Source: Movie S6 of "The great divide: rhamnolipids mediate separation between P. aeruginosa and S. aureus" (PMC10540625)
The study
The authors ask how swarms of Pseudomonas aeruginosa interact with other bacteria and with added molecules on soft agar (0.5%) swarm plates, and what part surfactants play. P. aeruginosa swarms grow as branches called tendrils and release a transparent surfactant containing rhamnolipids.

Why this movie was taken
To image surfactant and tendrils together without dye. Wild-type P. aeruginosa (PA14) was spotted at the centre and wild-type S. aureus USA300 s1 at six satellite positions, evenly spaced on a 5.8 cm diameter circle. Plates were kept at 37 °C. Left: IRIS, the reflection of a grid of white squares off the plate surface; distortions and edges in the reflection reveal surface relief and liquid boundaries. Right: differential IRIS, the absolute difference between images 30 min apart; bright means changed, dark means unchanged. There is no fluorescent marker. One image every 30 min over 18 h after inoculation; no clock or scale bar is visible in the two frames checked.

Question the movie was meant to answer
How do the surfactant layer and tendrils of the central swarm behave near S. aureus colonies, and does the surface around those colonies change?

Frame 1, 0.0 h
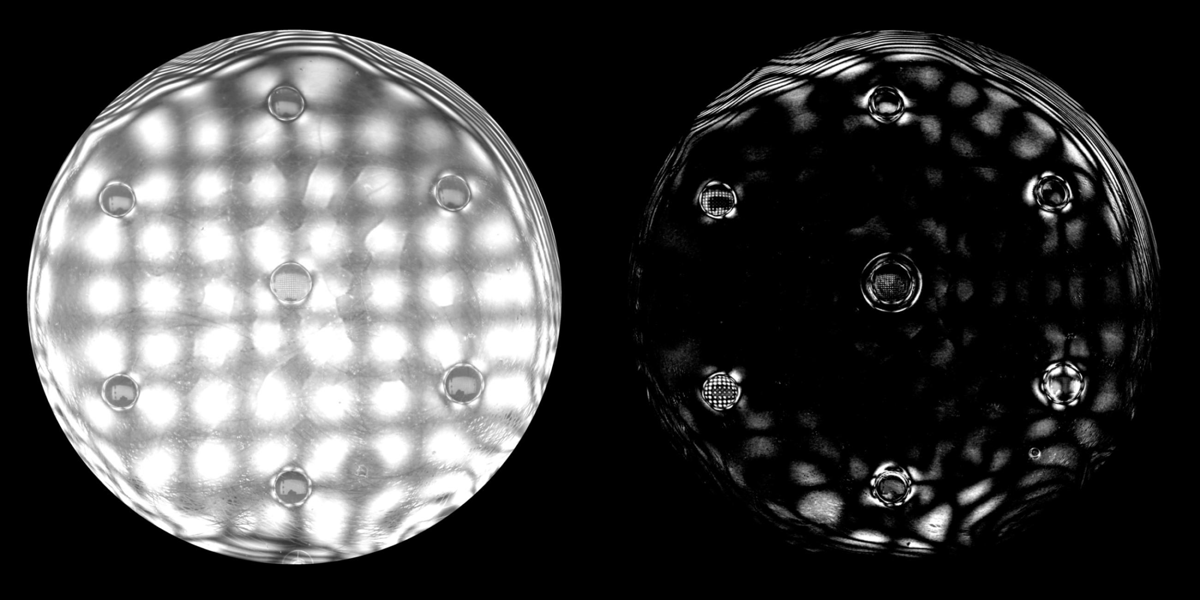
The system is two bacterial species sharing one soft, wet agar surface. At the centre, *P. aeruginosa* PA14 can swarm: flagellated cells move together in a thin liquid film. From other work, crowding switches on quorum sensing (notably Rhl), which drives synthesis of rhamnolipids and their HAA precursors. These lower surface tension, so a clear fluid layer can spread ahead of the cells, which follow as branching tendrils. The six surrounding *S. aureus* colonies lack flagella, but this species can secrete its own surfactants, the phenol-soluble modulins, under agr control. The experiment asks whether the surfactant layer and tendrils change near these neighbours, and whether the colonies alter the surface around them.

For now, both species are confined to their inoculation spots. The reflected grid runs largely unbroken across the agar between them, with no tendrils and no clear surfactant front. The differential signal at the spots probably reflects inoculum fluid soaking in, evaporating or relaxing, while the patchy change toward the plate margin suggests the agar is still settling or drying. The PA14 spot alone has a distinct second ring around it, perhaps fluid wetting outward; one interval cannot separate that from early surfactant release. At this stage the cells are probably adapting and multiplying before quorum is reached.

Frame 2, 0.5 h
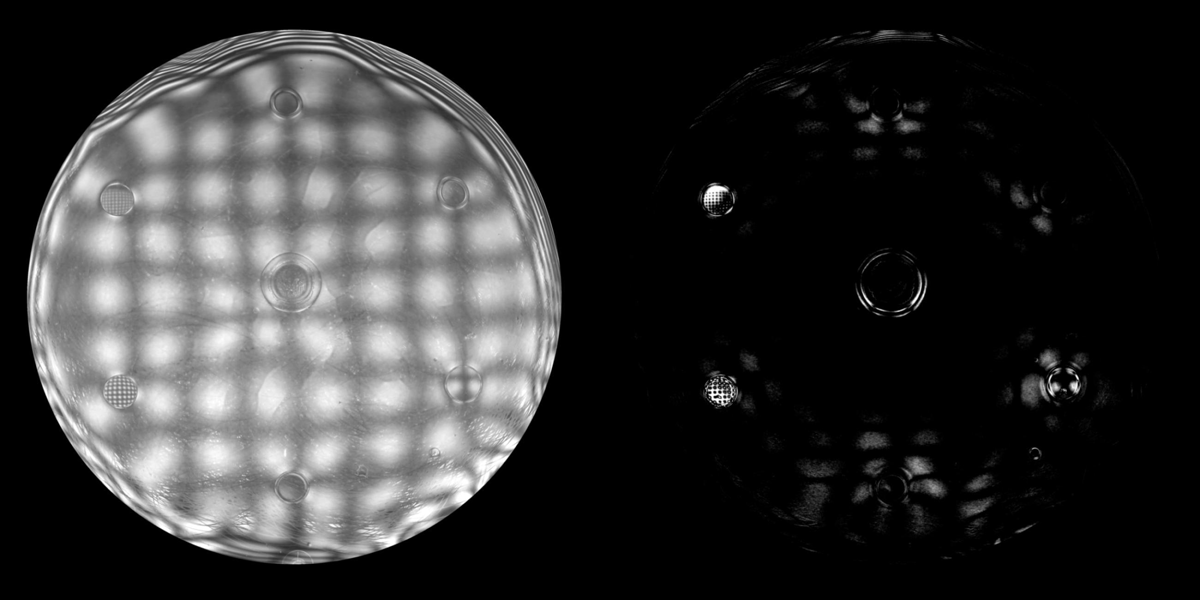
The PA14 spot now has a thin fluid layer spreading from it, while the *S. aureus* spots stay within their original footprints. A smooth, circular boundary about 9 mm across (scaled from the satellite circle) surrounds the roughly 6.5 mm original drop, so the edge has moved out a little over 1 mm. The differential compares each image with the next one, which puts the edge at about 10 mm across by 1 h, with slower spreading.

This supports surfactant-driven wetting over simple soaking, since no *S. aureus* spot shows a comparable halo. Half an hour is short for much new growth, so the fluid is probably driven largely by rhamnolipids or HAAs carried over in the inoculum; inoculum volume or medium could also contribute. The round edge and absence of tendrils give no sign of swarming.

The *S. aureus* drops are changing curvature as they lose liquid, at different rates, so their strong differential signal probably reflects drying rather than secretion.

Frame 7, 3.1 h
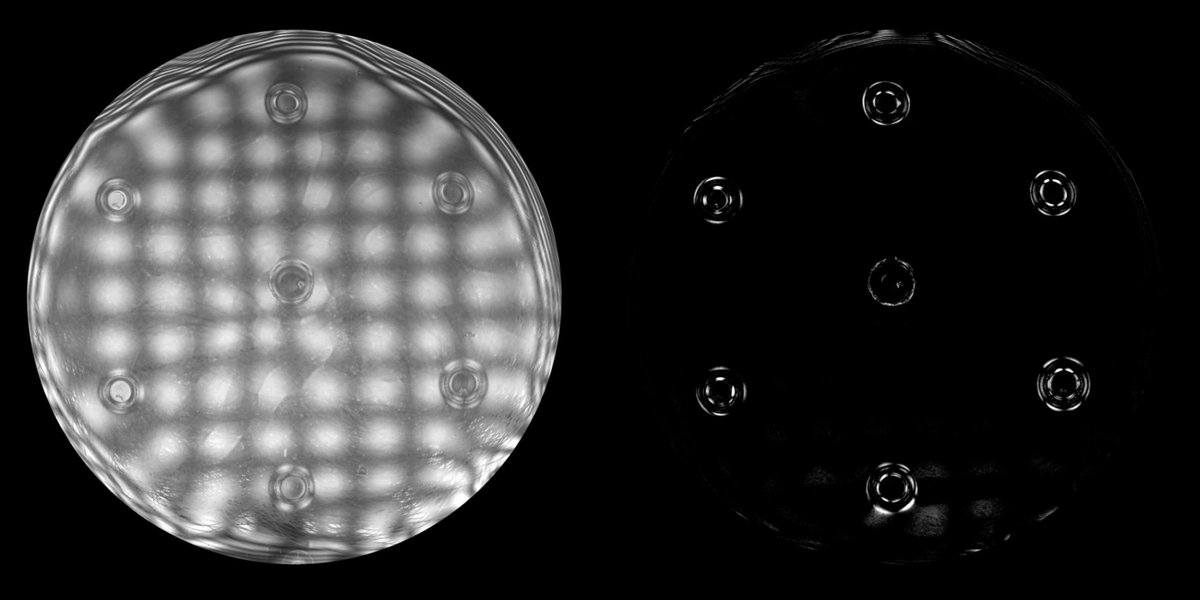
The early wetting burst from PA14 has run out, and all seven spots, *S. aureus* most strongly, now develop relief around themselves. The PA14 fluid edge slowed as it reached about 11 mm across by 1.5 h, then lost its contrast without reaching a neighbour. This fits a small carried-over dose of surfactant thinning and soaking into the agar; sustained rhamnolipid synthesis should have kept the edge advancing.

The *S. aureus* drops finished drying by about 1 h, as their lens-like reflections disappeared. From about 1.5 h, each gained concentric rings that widened from roughly 5 to 7 mm, so drying alone no longer explains their differential signal. Growing colonies may be drawing water osmotically, or secreting phenol-soluble modulins that wet the rim. However, PA14 gains a weaker ring too, so solutes from the drops redistributing water in the gel could contribute. The rings alone cannot show whether the surface rises or sinks. No tendrils have formed.

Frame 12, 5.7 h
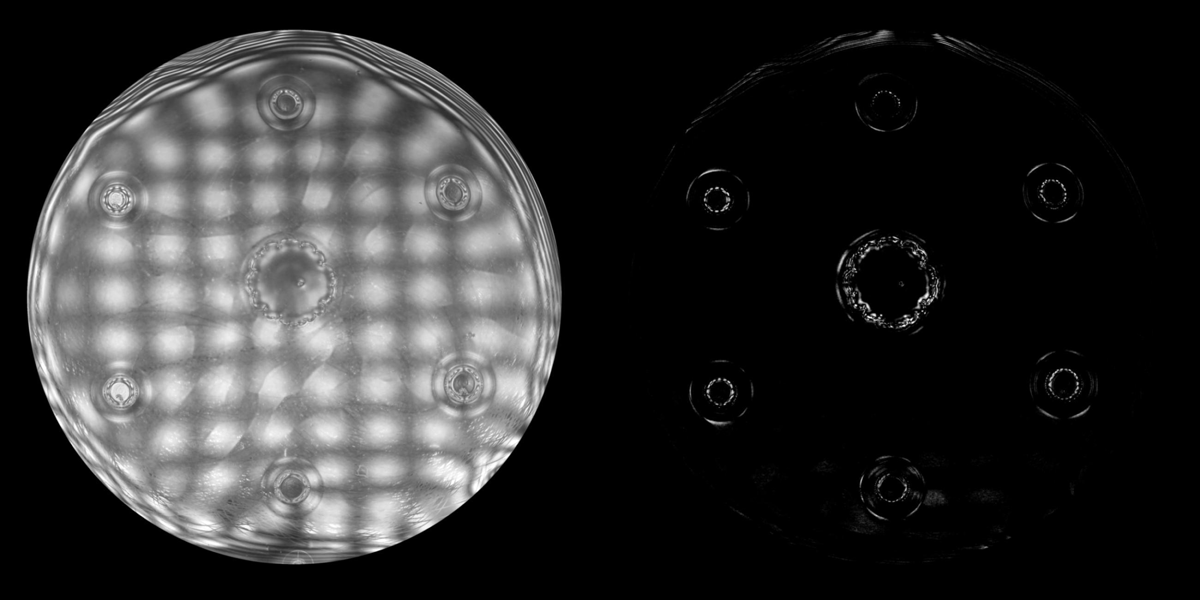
PA14 has begun swarming: after holding its roughly 7 mm footprint through 3.6 h, the colony broke outward to about 10 mm by 4.1 h with a scalloped edge. It then slowed, reaching about 13–14 mm by 5.7 h. A smooth boundary runs about 1 mm ahead of the lobes, fitting a surfactant-bearing fluid film that cells follow. The delay suggests growth to a quorum, Rhl-driven rhamnolipid synthesis, then release once the film allowed flagellated cells to move. Behind the rim the surface turns smooth and the old spot edge fades, suggesting a continuous wet film with cells and fluid piled at the front. The lobes could be tendril precursors, but none has yet elongated.

*S. aureus* stays in place. The outer relief rings widen to about 10 mm, while beaded inner rings, probably grid reflections on steepening colony rims, suggest thickening by growth. Continued widening favours ongoing colony activity over leftover drop solutes, but cannot separate osmotic water flow from phenol-soluble modulins. The species' visible boundaries remain well apart.

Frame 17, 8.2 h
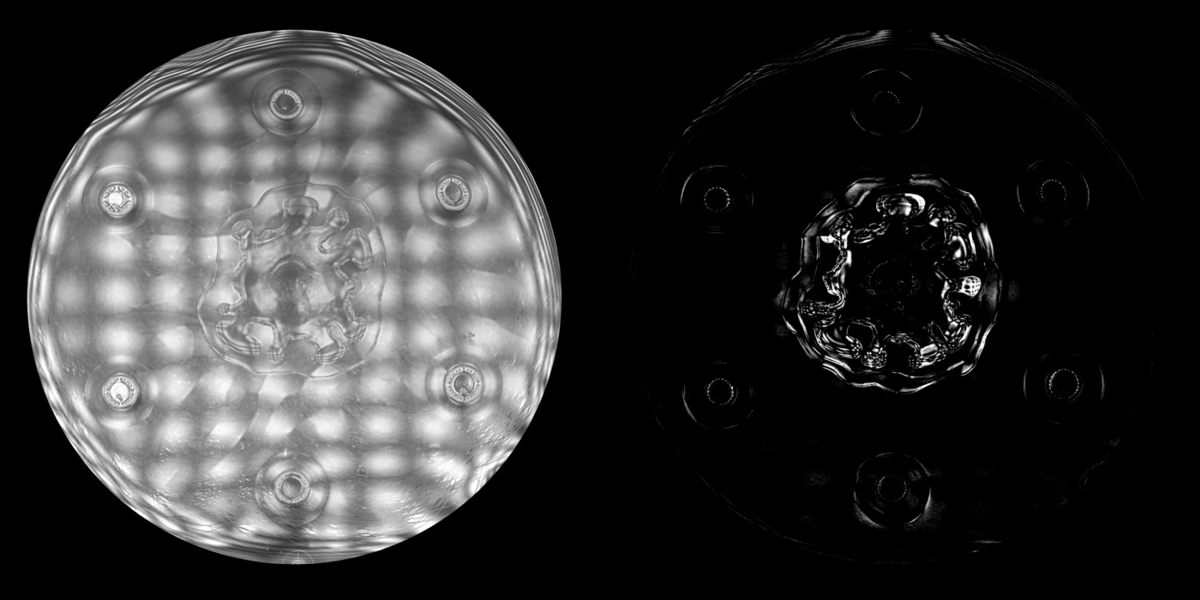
PA14 has shifted from slow, lobed spreading to rapid fingered spreading. The swarm barely moved until 6.2 h, but its fluid edge then advanced to about 17 mm across by 6.7 h and 28-29 mm by 8.2 h, recently at roughly 5 mm/h outward. The scallops broke into about ten fingers, led by a few corners, supporting the earlier idea that lobes were precursors; they are still short and could yet merge.

The smooth surfactant edge now runs roughly 2-3 mm ahead of the tips, up from 1 mm, so the film is outpacing the cells. Rising rhamnolipid output from a larger population could drive this, with surface-tension gradients drawing fluid outward and destabilising the rim. Rounded tips reflecting shrunken grids suggest raised, domed masses of cells and fluid. Relief in the centre changes around 6.7-7.2 h, then quiets, perhaps as fluid redistributes outward.

*S. aureus* rings keep widening on all sides, to about 11 mm, but ever more slowly. A front that slows while it spreads fits fluid or surfactant creeping out from a growing colony. PA14's edge remains roughly 7-10 mm from the rings, nearest at the top colony because the swarm started slightly off-centre, with no clear local deflection.

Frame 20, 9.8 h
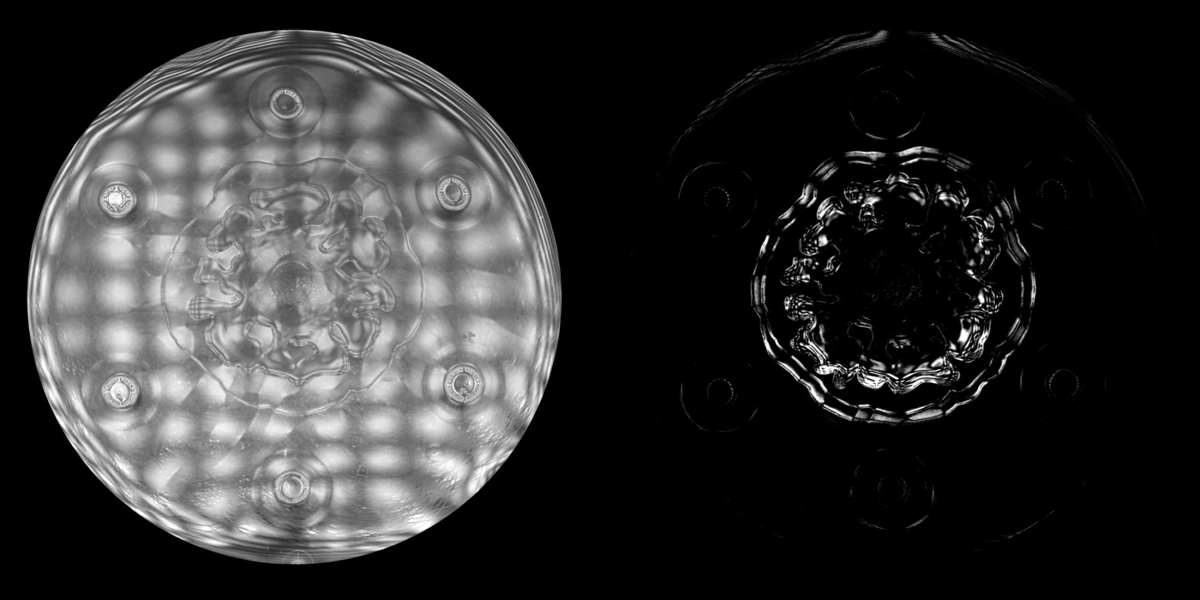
PA14 keeps wetting the agar faster than its cells colonise it, while several young fingers broaden and fuse. The surfactant film grows to about 39 mm across, slowing from roughly 5 to 3 mm/h outward, as expected if its supply feeds an ever longer perimeter and thins. Finger tips advance only about 1.5-2 mm/h, so the film now leads by roughly 4-6 mm.

On some sides the tips swell sideways and join into a continuous scalloped rim, leaving the outlines of former gaps behind; elsewhere they remain separate. Fluid and cells probably reach the rim faster than the tips can carry them outward, so neighbours coalesce before new lobes bud. The quiet interior suggests relief changes mainly at the rim.

*S. aureus* rings are still creeping outward, to about 12 mm across, so whatever spreads from these colonies is still spreading when the swarm approaches. The film is now within about 3-4 mm of the nearest rings without contact. Its edge dents slightly facing one colony, but similar undulations occur elsewhere, so this is not yet a response.

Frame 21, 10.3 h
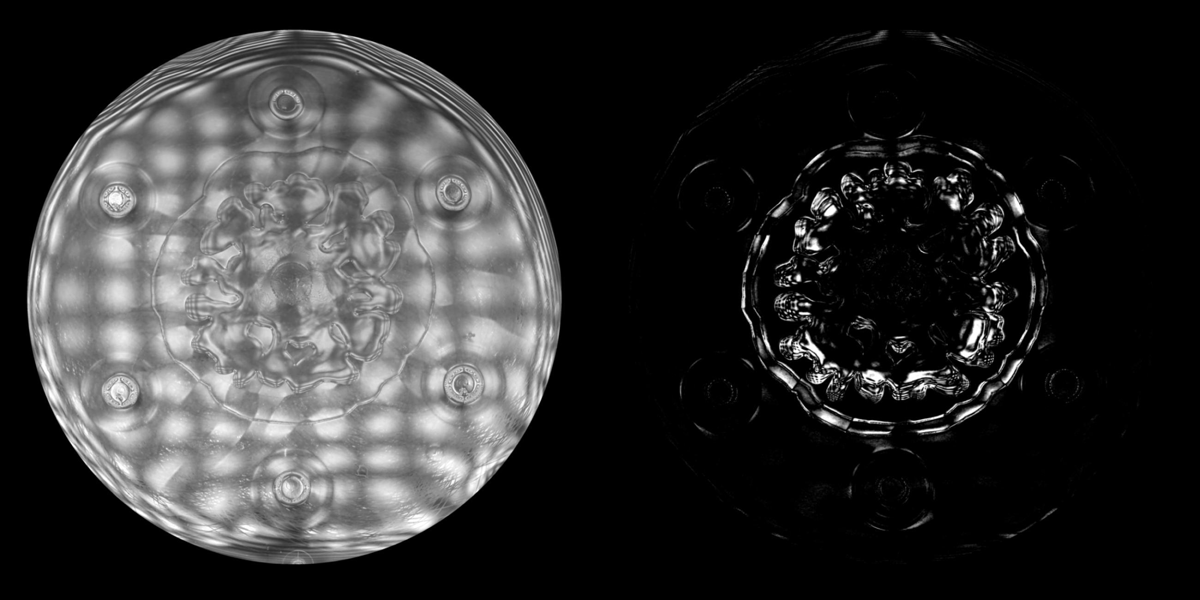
The surfactant film from PA14 is nearing the surface zones around *S. aureus*, while its fused cell front buds again. The film reaches about 42-43 mm across, still gaining about 3 mm/h outward, and the differential implies a similar rate over the next interval. It leads the tips by about 4-5 mm and lies within about 2 mm of the nearest rings, nearly touching by the end of that interval.

The film edge still gives no clear sign of responding. It lags facing the top colony, but it lagged as much half an hour earlier, when farther away; facing the other colonies it runs ahead or behind its neighbours with no pattern. This fits ordinary undulation of a thin film that has not yet met anything.

The joined rim splits into roughly 15-20 rounded lobes advancing near 3 mm/h, supporting coalescence followed by budding. Thick fluid and cells at the rim probably become unstable, while the interior stays quiet. The tips remain too far away to test how cells respond to *S. aureus*.

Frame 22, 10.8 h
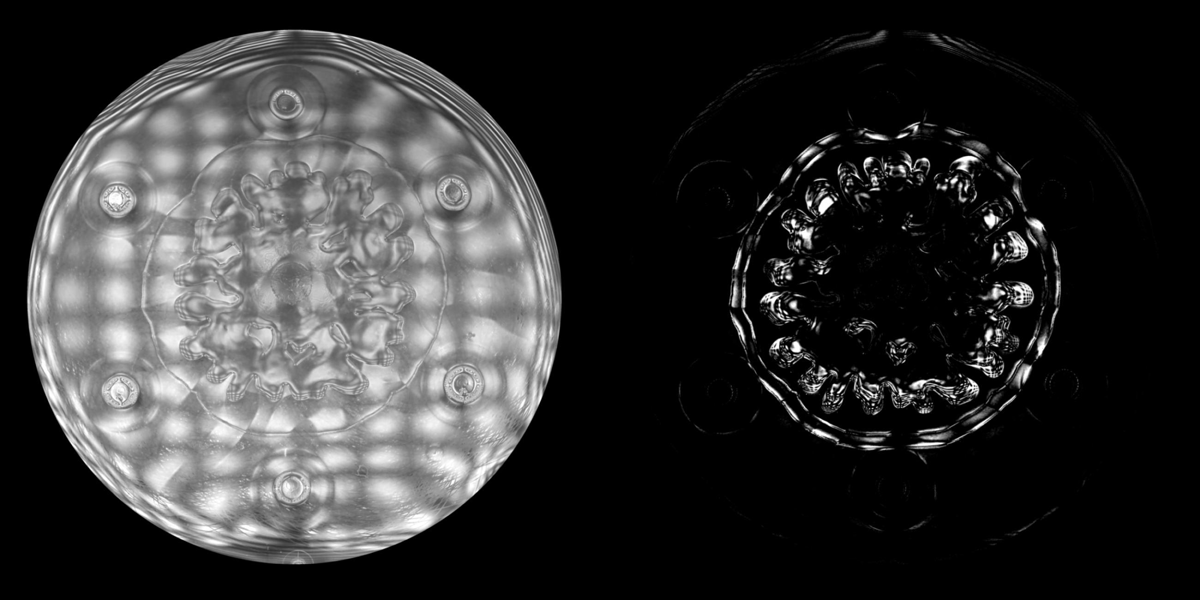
The surfactant film from PA14 is now meeting the altered agar around *S. aureus*, and its advance there is becoming uneven. It has grown to about 45-46 mm across at roughly 3 mm/h outward. The edge touches the outer relief ring of the top colony and has just begun to press into that of the upper-right one, and the differential for the next interval shows notches facing these two colonies while the film pushes ahead on either side. The two nearest colonies lag first, by about 1.5 mm, which makes local slowing by the ring more likely than random undulation. Phenol-soluble modulins lowering surface tension ahead of the film, or a change in surface height, could each explain it. Away from contact, the rings, about 12 mm across, keep their shape.

PA14's lobes have lengthened into some 18-20 separate fingers, now proper young tendrils. Their tips have sped up to about 3 mm/h, so the film's lead stays at 4-5 mm. Cells and fluid probably now feed the tips fast enough for extension to outrun fusion, while the interior stays quiet. The tips have not yet reached any colony's zone.

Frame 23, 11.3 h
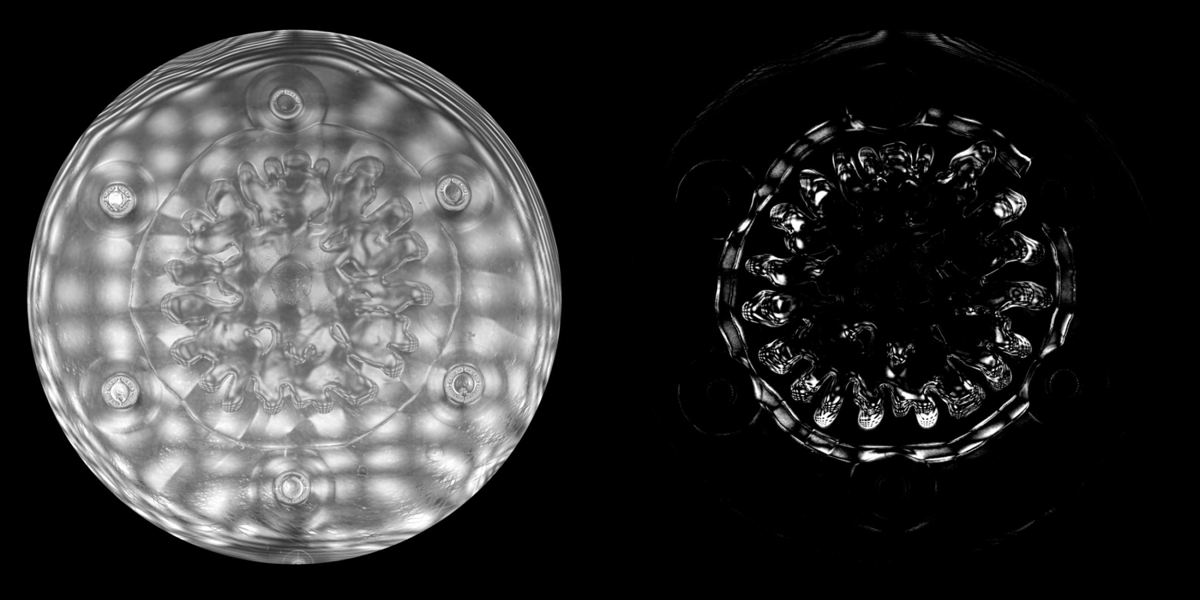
The PA14 surfactant film slows where it meets the surface zones around *S. aureus*, and pushes their swarm-facing edges inward. In open directions it gains about 2 mm, reaching roughly 50 mm across. At the top and upper-right colonies the film edge turns into a faint line lying about 4-5 mm from the colony centre, inside the ring outline, which remains near 6 mm on the other sides; at the lower-right colony it has just entered. The interruption in the differential band there therefore marks an edge that has grown faint and slow, not one that has stopped.

The ring thus behaves as a boundary that resists but yields. That fits two fluid films meeting, with phenol-soluble modulins having lowered surface tension inside the ring and so weakened the gradient pulling PA14's film outward. A fixed raised rim explains a moving boundary less easily.

PA14's fingers lengthen at about 3-5 mm/h with rounded, domed tips, so fluid and cells still feed them and fusion has largely given way to extension. The film's lead stays near 4-5 mm in open directions, but at the top, where the film is slowed, the tips are closing to about 2-3 mm.

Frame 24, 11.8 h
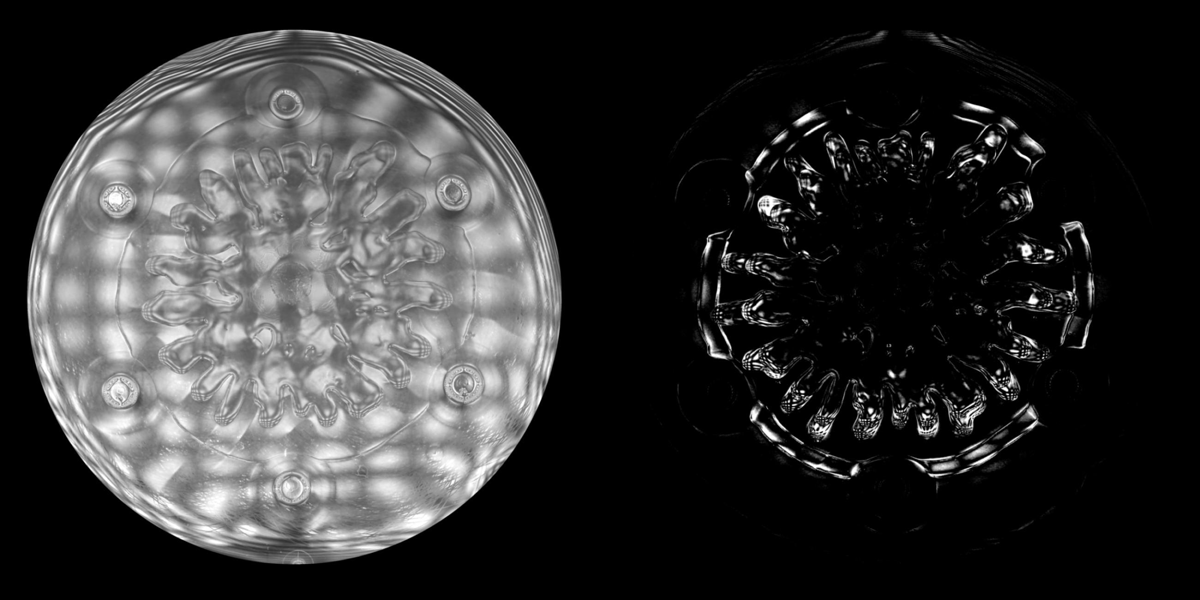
The PA14 surfactant film is now slowed facing all six *S. aureus* colonies, while it still spreads freely between them. In open directions its edge gains about 2 mm, reaching roughly 53-54 mm across. The differential, once a nearly continuous band, has split into six arcs with a gap opposite each colony. This sixfold match argues against local agar flaws and points to something every colony does.

Within each gap the boundary survives as a faint line curving 4-5 mm from the colony centre, inside the former 6 mm outline. Facing the upper-left colony it moves in about 1 mm per half hour, roughly half the open-agar speed. *S. aureus*'s zone is therefore being compressed from the swarm side while its far side stays in place. A surfactant film of phenol-soluble modulins, pushed back by PA14's film, would behave this way; osmotic water movement remains possible.

PA14's tendrils lengthen fastest through the open gaps. Tips there advance about 5 mm/h, and the next-interval differential suggests 7-8 mm/h, against nearer 3 mm/h toward the bottom colony. The film's lead in the open gaps falls to about 3.5 mm. At the upper-right colony, a tip has already reached the compressed boundary, about 1.5 mm from the colony's edge, giving the first close approach of PA14 cells.

